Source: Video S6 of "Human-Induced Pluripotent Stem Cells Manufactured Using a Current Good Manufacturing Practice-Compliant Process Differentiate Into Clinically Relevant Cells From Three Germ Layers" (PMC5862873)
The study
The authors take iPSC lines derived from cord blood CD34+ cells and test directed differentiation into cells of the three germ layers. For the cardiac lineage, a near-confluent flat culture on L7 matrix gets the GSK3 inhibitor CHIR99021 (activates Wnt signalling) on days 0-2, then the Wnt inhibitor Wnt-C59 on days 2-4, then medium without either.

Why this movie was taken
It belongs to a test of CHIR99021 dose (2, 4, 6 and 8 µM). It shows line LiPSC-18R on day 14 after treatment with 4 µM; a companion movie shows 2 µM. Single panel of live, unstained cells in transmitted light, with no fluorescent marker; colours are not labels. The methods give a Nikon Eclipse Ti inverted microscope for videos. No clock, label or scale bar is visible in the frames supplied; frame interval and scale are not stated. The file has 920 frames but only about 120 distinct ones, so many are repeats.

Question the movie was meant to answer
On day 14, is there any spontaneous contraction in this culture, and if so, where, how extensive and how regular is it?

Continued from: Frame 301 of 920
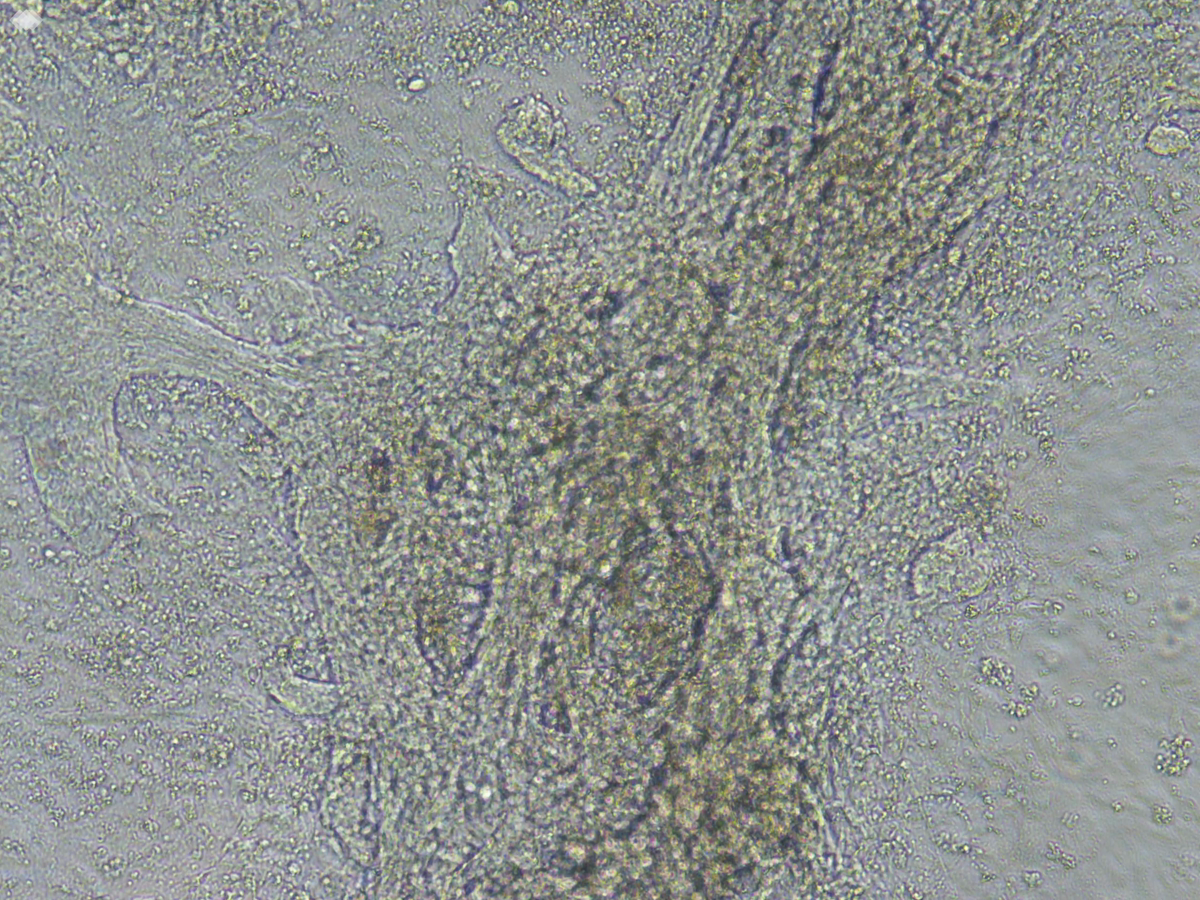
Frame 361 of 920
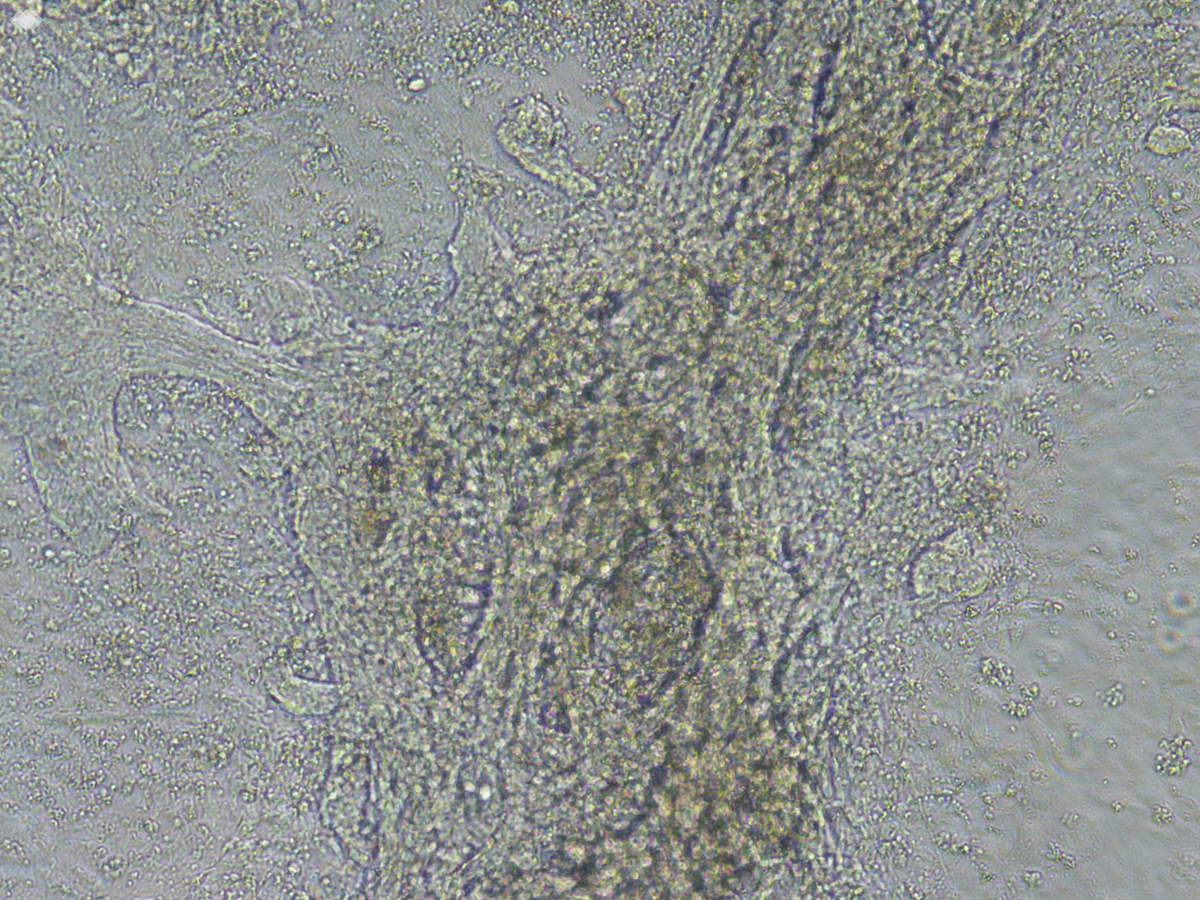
The ridge rests. After a last slight return at the start, the upper arm, both pockets, the left margin and the right flank sit where they sat before the second contraction, and the leftward strands are slack. Only fine grain flickers, in thick and thin tissue alike.

This is the pause between beats. The ridge returns to the same resting shape each time, so the tissue is elastic and is not ratcheting itself tighter. If cardiomyocytes drive it, their cytosolic calcium is now low and their sarcomeres slack while the cells with the fastest rhythm drift back to threshold. The first two contractions began about 180 frames apart; if the rhythm is regular, the next should start soon after this interval.

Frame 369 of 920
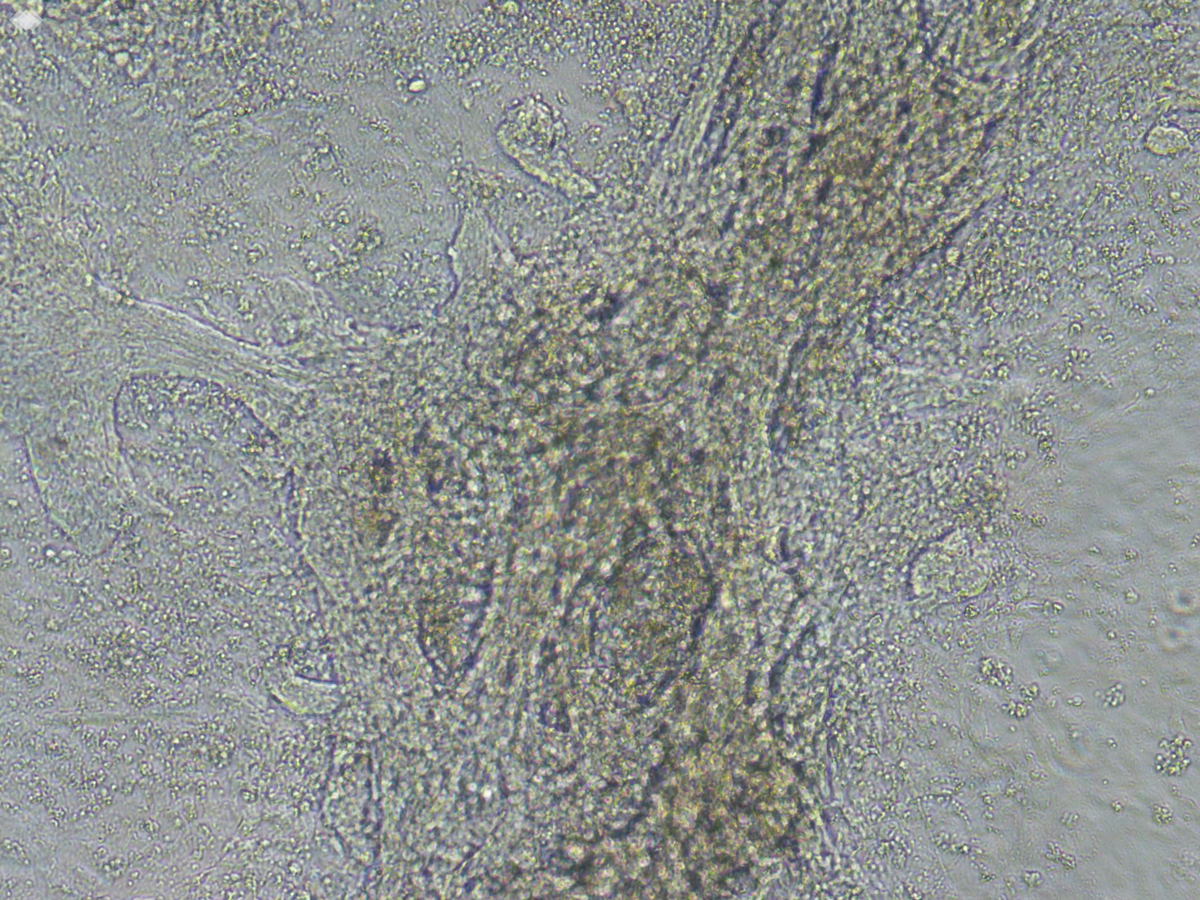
The ridge contracts for the third time, after about the same pause as before. Within a few frames the upper arm is pulled toward the core, the left margin and left pocket move rightward, and the right flank and dense lower mass move leftward, so the clefts beside and below the oval pocket close up and darken. The stroke is caught about two-thirds complete. The leftward strands are drawn slightly toward the ridge, and cell clumps beyond the right flank stay nearly still.

The lower mass and right flank are already near their full excursion while the left pocket is only half way, which again points to a pull that begins low on the right. In other iPSC-derived cardiac sheets, though, movement starts at several sites even when excitation comes from one region, because stronger areas stretch weaker ones (PMC7511828), so the earliest movement need not mark the pacemaker. Equal spacing of three beats now supports a regular rhythm.

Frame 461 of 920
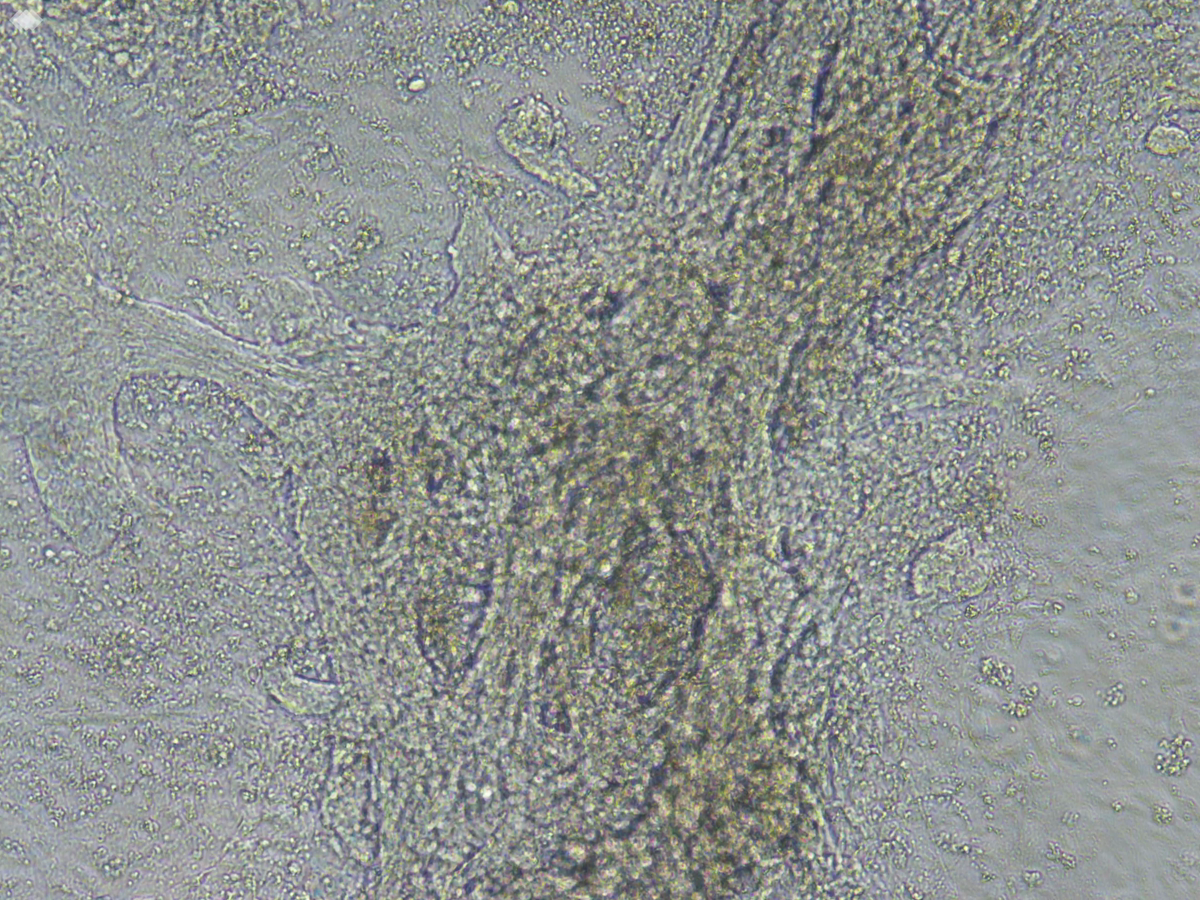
The ridge reaches the peak of its third contraction, holds it and then relaxes most of the way. The upper arm and pockets first move further inward to the same peak as in the earlier beats; after the middle of the interval the upper arm, left margin and right flank slide back, and about three-quarters of the displacement is gone by the end. The leftward strands are tugged inward and released in step with the ridge.

The stroke keeps its size and pattern: at the peak the upper arm and its junction with the core shrink by about 3.5% in area, and the thin tissue bordering the left margin is stretched by about 1.5%. Active tissue shortening while its border lengthens fits cardiomyocytes pulling on a compliant, probably passive surround. As calcium returns to the sarcoplasmic reticulum, that stretched border and the tissue's own stiffness help restore its shape.

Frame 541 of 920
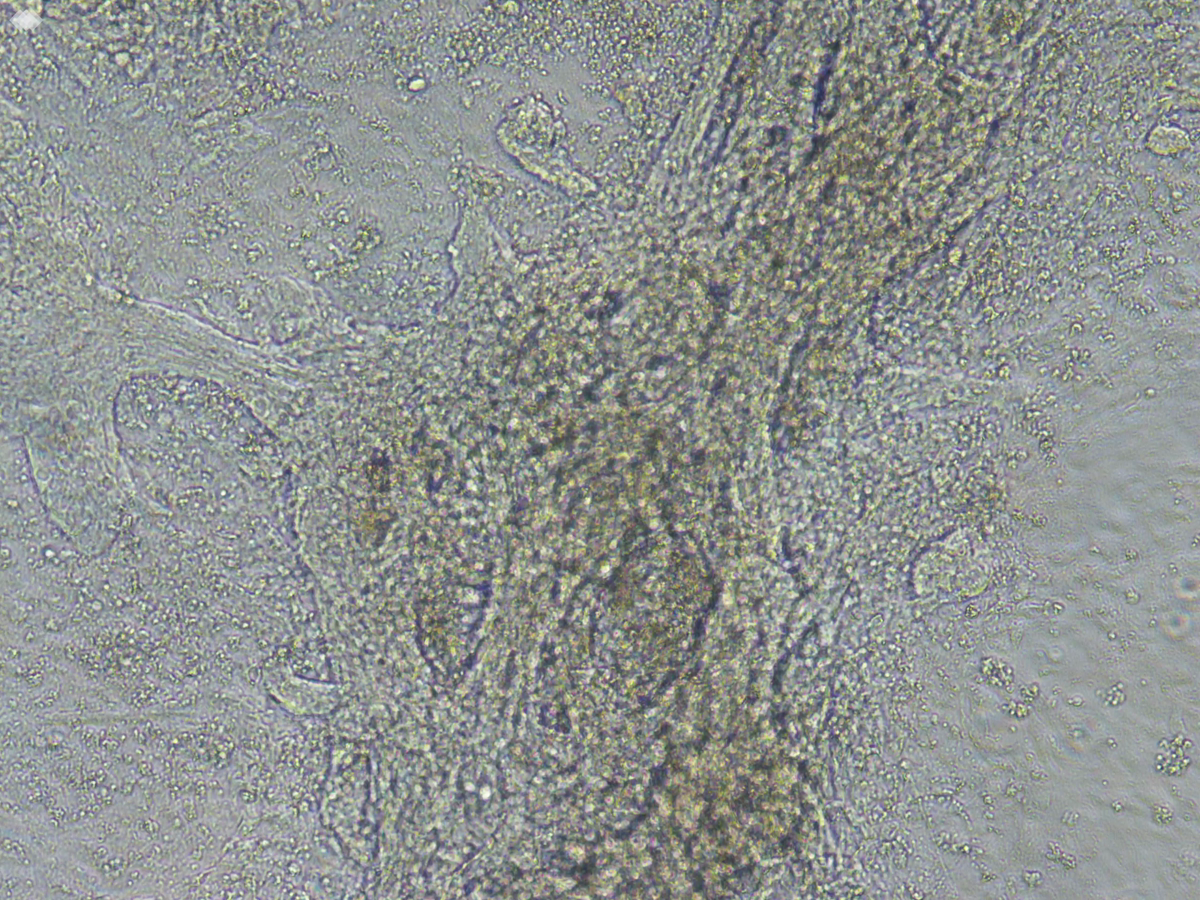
The ridge finishes relaxing from its third contraction and rests. The last quarter of the displacement disappears early in the interval, as the upper arm and oval pocket settle back to the positions they held before the beat; after that the ridge, its bundles and the leftward strands keep still, with only directionless flicker in the grain.

The full return to one resting shape, for a third time, shows that nothing is drifting or tightening permanently. If cardiomyocytes drive the ridge, their calcium is low and their sarcomeres slack while the pacing cells depolarise slowly. Contractions so far have been about 185 frames apart, so a regular rhythm puts the next one soon after this interval. Frame number is a coarse clock, because the tissue is sampled only about eight times per cycle.

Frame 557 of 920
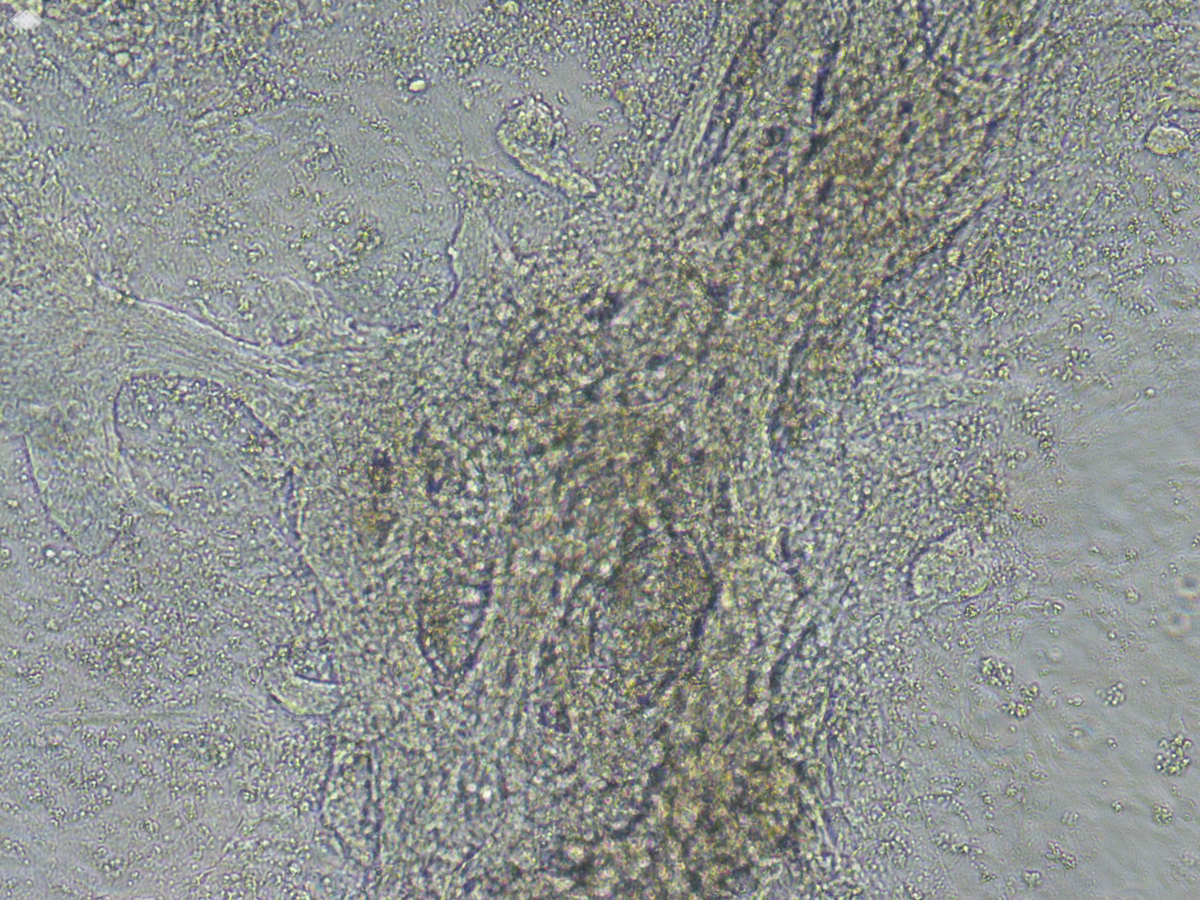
The ridge begins its fourth contraction, at the expected time. It rests until near the end, then the dense lower mass and right flank move leftward and the left margin rightward, and the upper arm starts toward the core. The stroke is caught a little under half complete: the lower mass has made about two-thirds of its usual excursion and the upper arm under half, while both pockets have made only about a fifth. The leftward strands are already tugged toward the ridge.

This partial view shows best that the ridge does not move all at once. The pull begins low on the right and along the left margin and reaches the pockets and upper arm later. An impulse spreading through coupled cardiomyocytes would do this, but so would strong regions shortening first and briefly stretching weaker ones. The timing, like that of the earlier beats, supports a regular rhythm.

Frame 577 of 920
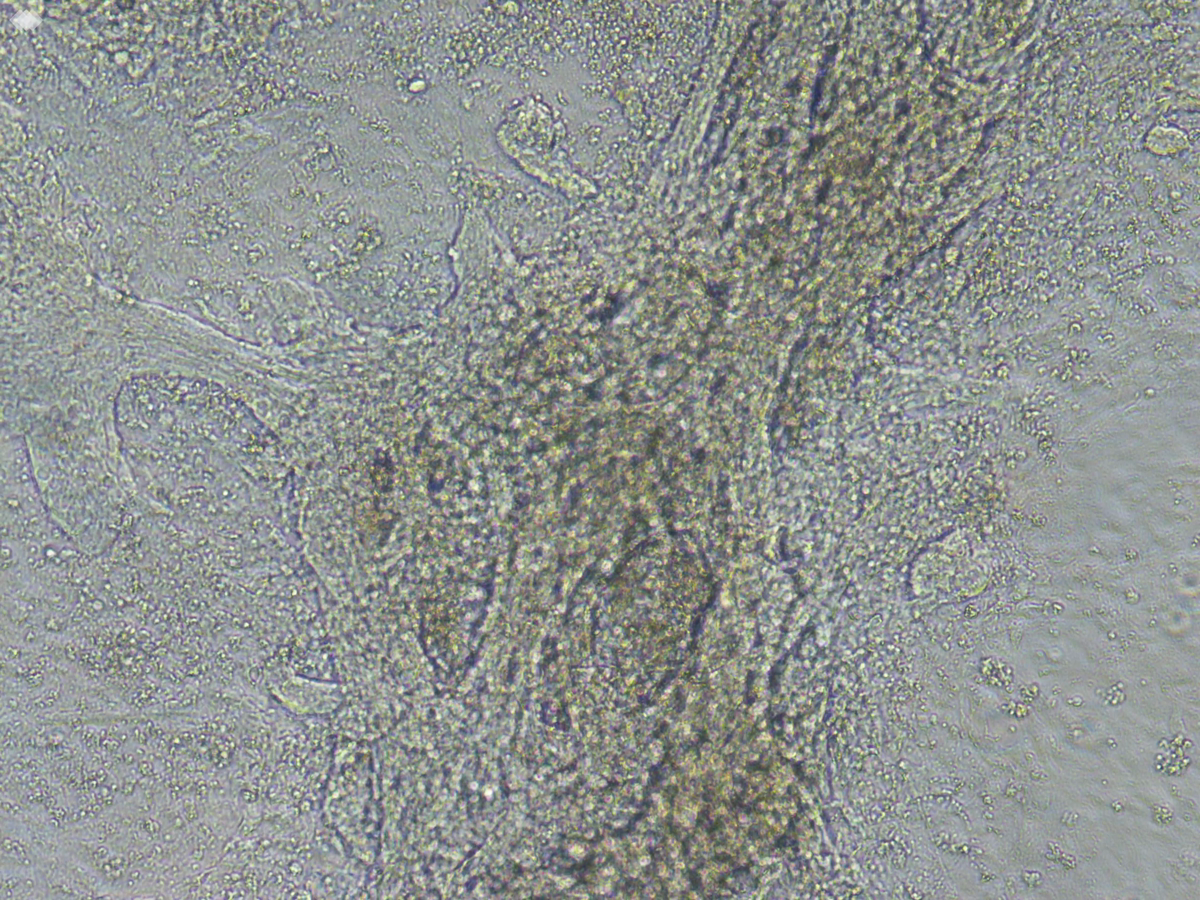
The ridge completes its fourth contraction. After pausing in the part-shortened state, it makes most of the remaining stroke late in the interval: the upper arm moves a similar distance again toward the core, both pockets slide upward along the ridge, and the left pocket also moves inward. The dense lower mass and right flank, which had tightened first, add less. The clefts among the arm's bundles stand out because the tissue there is being compressed.

The peak matches the earlier ones in size and direction. The pockets move only once the upper core is shortening, as if carried passively by muscle around and above them. Strong, repeatable shortening in the arm and upper core suggests that most of the coupled cardiomyocytes lie there, whereas the lower right part leads in time. The second half of the stroke was caught here because the tissue is sampled at a slightly different phase in each beat.

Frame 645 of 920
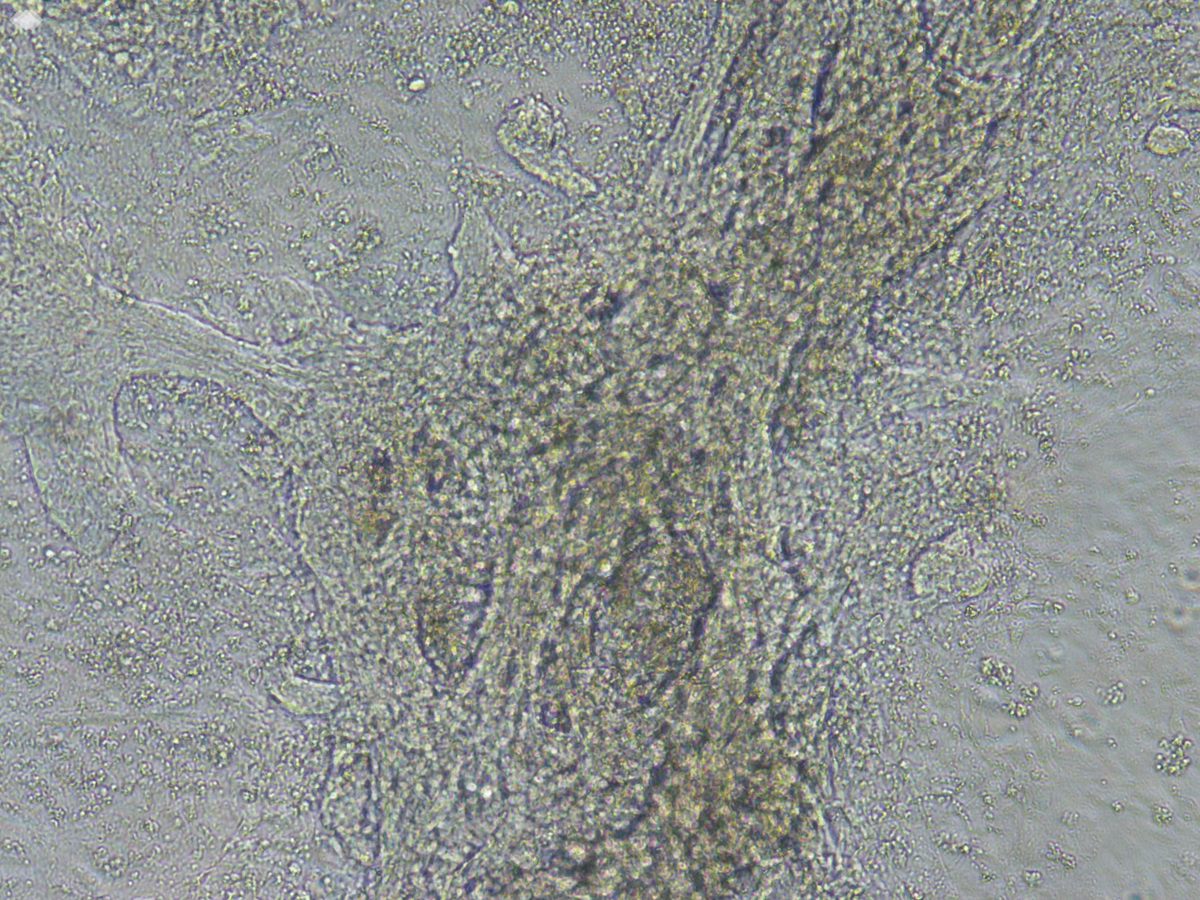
The ridge holds its fourth contraction and then relaxes by about two-thirds. For much of the interval it stays near its peak, with the upper arm drawn toward the core and the pockets carried up the ridge; then the upper arm, left margin, pockets and right flank slide back in one direction until the end. The dense lower mass releases ahead of the upper arm, and the leftward strands slacken as the ridge lets go.

The return is a displacement of the whole ridge, not just a softening of clefts, so this is a real relaxation and the fourth reversal in a row. The region that tightens first also releases first, which fits a similar contraction passing through each part of a coupled tissue with a delay. Slower release than shortening is again consistent with calcium reuptake and elastic recoil setting the pace.

